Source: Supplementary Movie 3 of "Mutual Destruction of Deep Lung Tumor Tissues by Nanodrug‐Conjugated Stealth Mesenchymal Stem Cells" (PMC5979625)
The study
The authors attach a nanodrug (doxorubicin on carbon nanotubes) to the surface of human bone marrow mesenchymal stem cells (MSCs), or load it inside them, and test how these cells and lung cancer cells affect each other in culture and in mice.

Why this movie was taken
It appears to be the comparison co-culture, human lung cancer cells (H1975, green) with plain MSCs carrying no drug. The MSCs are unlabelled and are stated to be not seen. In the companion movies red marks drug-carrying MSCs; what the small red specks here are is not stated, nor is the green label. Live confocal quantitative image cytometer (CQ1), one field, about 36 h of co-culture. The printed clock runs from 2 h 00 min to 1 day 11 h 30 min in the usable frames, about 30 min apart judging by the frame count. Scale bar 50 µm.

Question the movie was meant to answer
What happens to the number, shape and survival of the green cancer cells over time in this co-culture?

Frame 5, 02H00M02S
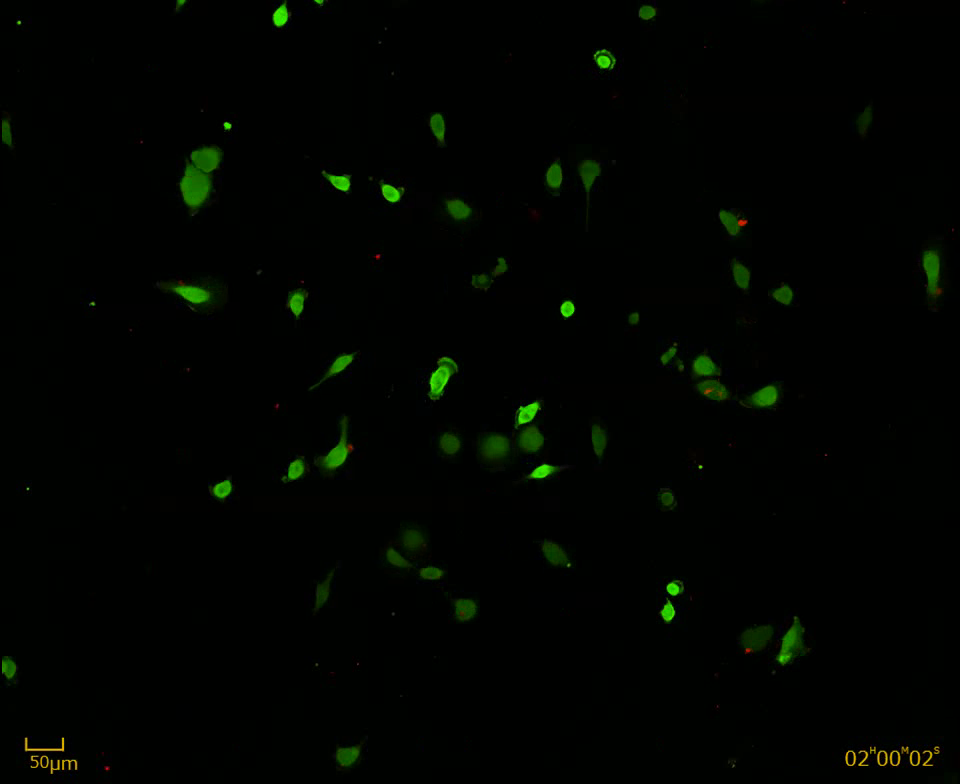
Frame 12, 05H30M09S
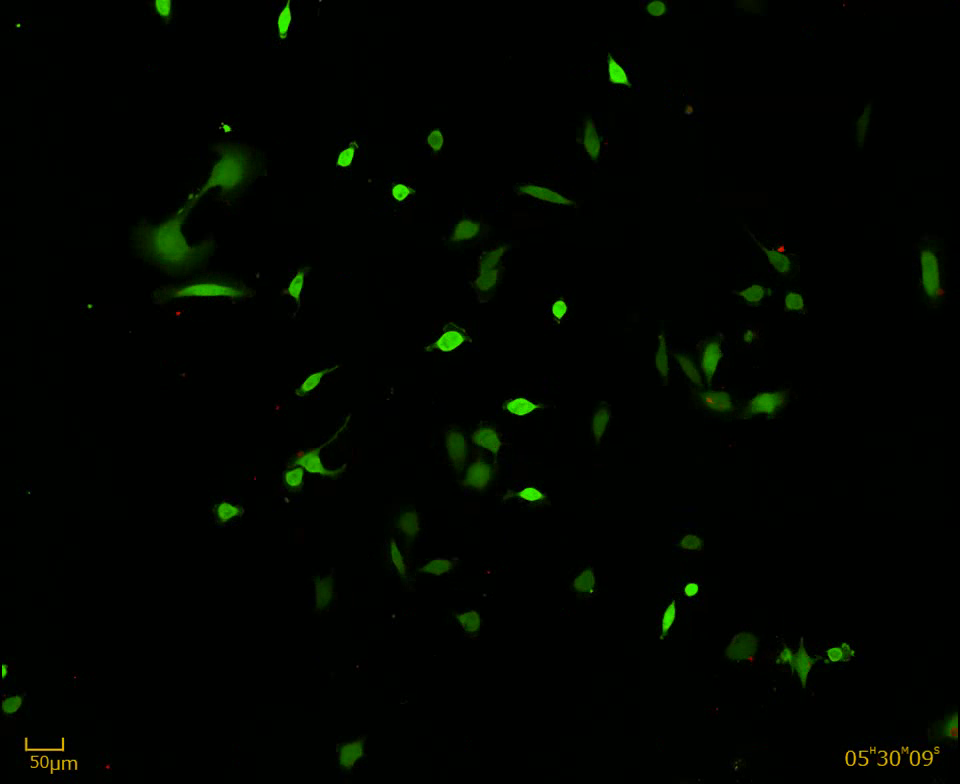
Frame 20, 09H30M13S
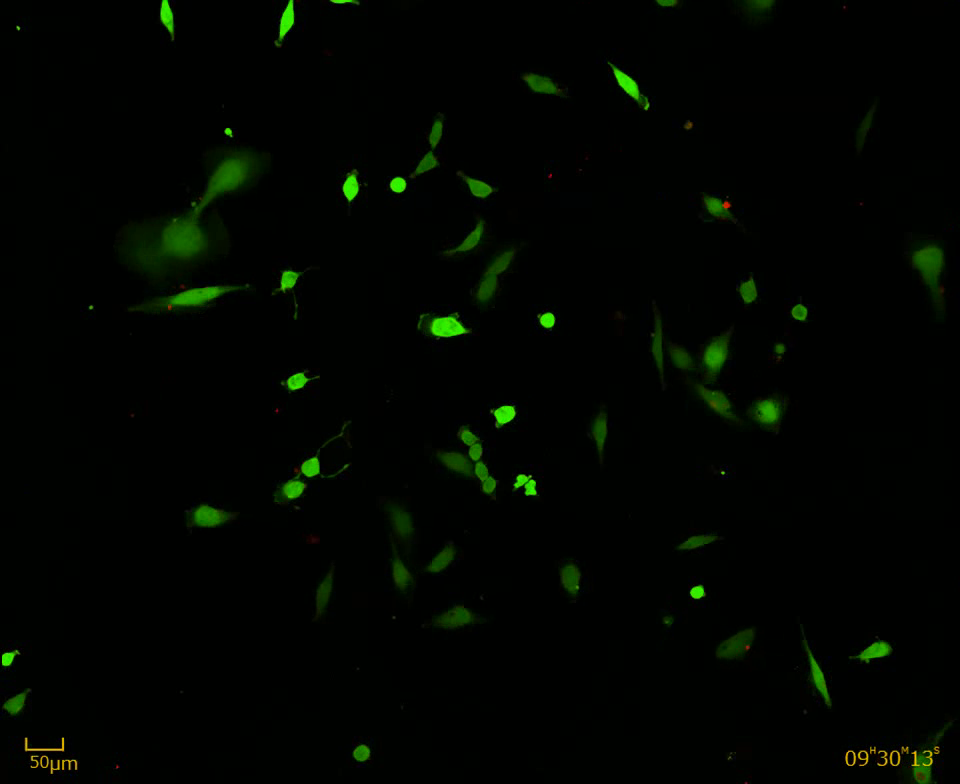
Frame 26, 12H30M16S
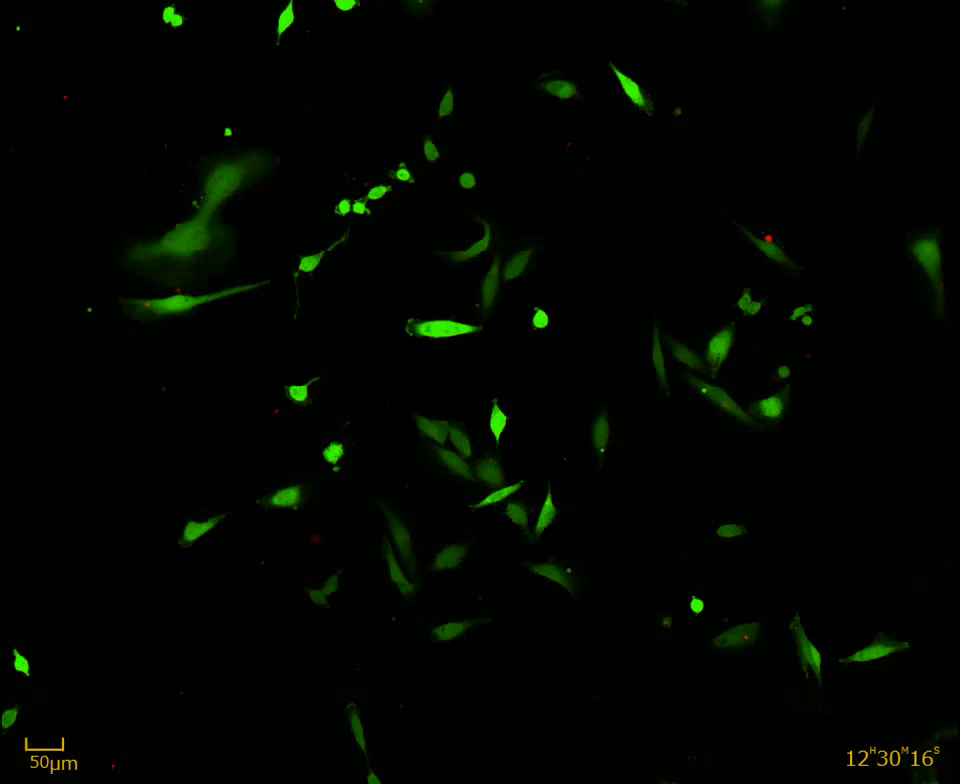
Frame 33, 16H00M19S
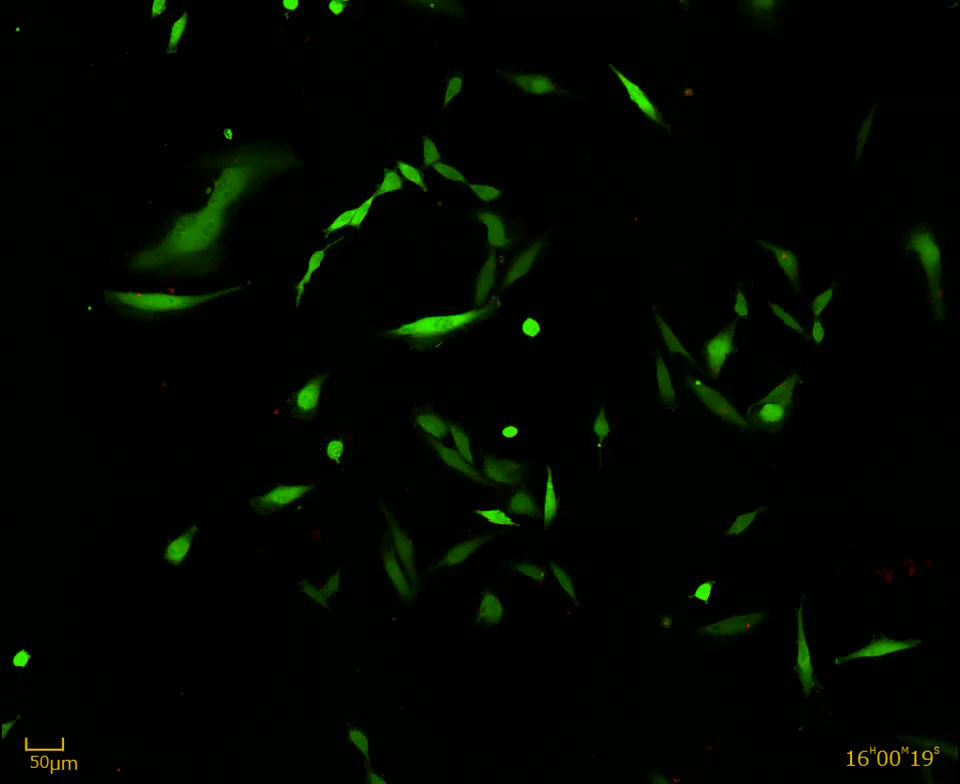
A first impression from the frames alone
Two large linked bodies merge over about 14 hours; the resulting giant cell collapses into a ball and dies unsplit about 25 hours after its first attempt. Seen: a strand a few micrometres wide joins the bodies, then widens until one cell remains by 16 h. The cell elongates to several hundred micrometres, collapses into a knobbly ball around 27 h, stays unsplit, blebs and loses most of its fluorescence by 33 h. Known: regression of a failed cytokinesis usually follows soon after furrowing, so reopening an already thin bridge over many hours is unusually slow. Inference: late abscission failure with a second mitosis that kills the cell is one reading. Fusion of two cells, including a stem cell with a cancer cell, is another, and the size and shape would suit a stem cell or hybrid.

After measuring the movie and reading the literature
Unfinished division reopens; the giant cell later dies
One green lung cancer cell appears to split almost in two, but its halves stay joined by a bridge that slowly widens until they look like one giant cell, which balls up and dies about a day after that division.

This rests on one cell with no nuclear, membrane or death marker. What is seen is a body dividing, a neck reopening and a giant cell dying; binucleation, a second mitosis, apoptosis and any cause are inferred.

The first reader began one step too late. Frames 1-4 show a single smooth round green cell; at frame 5 (2 h) two touching bodies replace it. They part to 118 µm, joined by a neck weakest at 4.5-5 h (apparent width about 8 µm, 0.21-0.24 of body brightness). The neck refills, with a dip near 8.5 h, and by 13.5-14 h matches the bodies and is over 20 µm wide. Other objects do not brighten.

The rounded start makes these sisters of one division, and their brightness match fits. One measurement pulls the other way: green in the slice rises fourfold at the split, against about twofold in the neighbour, which I attribute, without proof, to optical sectioning of a tall cell.

I then looked at 12 other divisions by eye; none re-merged while followed. The neighbour thinned its bridge to 0.03 of body brightness and broke it about 5.5 h after division. The giant's bridge never became that thin, so "already thin bridge" overstates it. Two of the 12 pairs give a warning: they look joined for over 15 h and then part. The giant differs, since its neck became brighter than the dimmer body, no seam showed, and it collapsed as one ball. Still, I lowered my confidence to 0.82.

The merged cell stretches to about 400 µm, becomes a knobbly 30 µm ball at 27 h, keeps its signal about 5 h, blebs, and has lost almost all green by 34 h. Timing and size suit a second mitosis; the knobbly surface and one similar collapse in Movie 1 suit direct apoptosis. A smaller cell here also rounds and fragments, so the death cannot be pinned on the failed division.

The paper passages, Figs 4 and 5 and supplement text I read do not describe this. The movie caption's "no apoptosis" is too strong for at least two cells, though Fig. 4a already reports 7.2% at 24 h.

The novelty argument, that regression should be prompt, fails: human mammary cells with chromatin bridges became binucleate 4.6-12.0 h after anaphase, and Hodgkin cells show bridges that later broaden. About 12 h lies at the slow end of that range. I score it low.

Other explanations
1. Two sisters that only overlap, 0.08. For: a published trap (PMC4416800), and 2 of 12 other pairs in this field touch for over 15 h and later part. Against: the giant's neck is brighter than the dimmer body from f29, no seam appears, and it collapses as ONE ball.
2. Fusion of two unrelated cancer cells or a settling doublet, 0.08. For: the fourfold signal rise at f4-5, and many rounded cells early. Against: one smooth ball beforehand, matched brightness, a joined neck from the start.
3. MSC-cancer hybrid, 0.02. Against: both halves equally green at once; MSCs unlabelled. Not strictly excludable.
4. Final ball as direct apoptosis rather than mitosis, 0.45. For: knobbly from its first frame; 1 similar collapse in Movie 1. Against: stable signal about 5 h before blebbing; about 25 h since the division; larger than the mother ball (30 against 26 µm). Surface shape does not decide it: the neighbour's first mitotic frame is as irregular (0.72). Another cell in this field also rounds (f62-65) and fragments at f66.
5. The ball is a different cell, below 0.05: it lies in the footprint of the giant's upper-right end as the giant vanishes, and no other source is seen.

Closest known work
Nearest: PMC3343085 (passages opened). Human mammary epithelial cells, H2B-GFP; persistent chromatin bridges cause furrow regression and binucleation 4.6-12.0 h after anaphase. Same late time scale. Differs: chromatin seen there, different cells, product's death not followed in the passages read.
PMC4416800 (passages opened): Hodgkin lines; 3.2% of 250 divisions keep a thin bridge that later broadens into a binucleate cell, under 1% only look fused. Same morphology and same trap; lymphoma cells.
PMC8322210 (passages opened): incomplete cytokinesis makes polyploid giant cells in GFP CHO-PRL3 cells.
PMC4855533 (passages opened) and PMC5432067 (passages opened): background on bridge regression and on re-fusion of tethered sisters.
PMC3870723 (Rengstl 2013): not available, known only through checks.
PMC6702736, PMC8699595: search openings only.
Left as new: only that one H1975 cell in this co-culture does it, followed to its death.

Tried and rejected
Counting nuclei by local-contrast filtering: only vacuole-like dark spots. Red inside the giant as a sign of MSC material: red/green constant at 0.22-0.23, 0-4 red-dominant pixels; weak, since MSCs here carry no stated red label. Total green as a conserved quantity to prove merging or ball identity: rejected, it falls when cells round, and its fourfold jump at f4-5 counts mildly against a simple division. Field-wide brightening: rejected. Ball roughness as a test of mitosis: inconclusive. A second re-merging event: the V-shaped pair looked like one but parts later, so rejected.

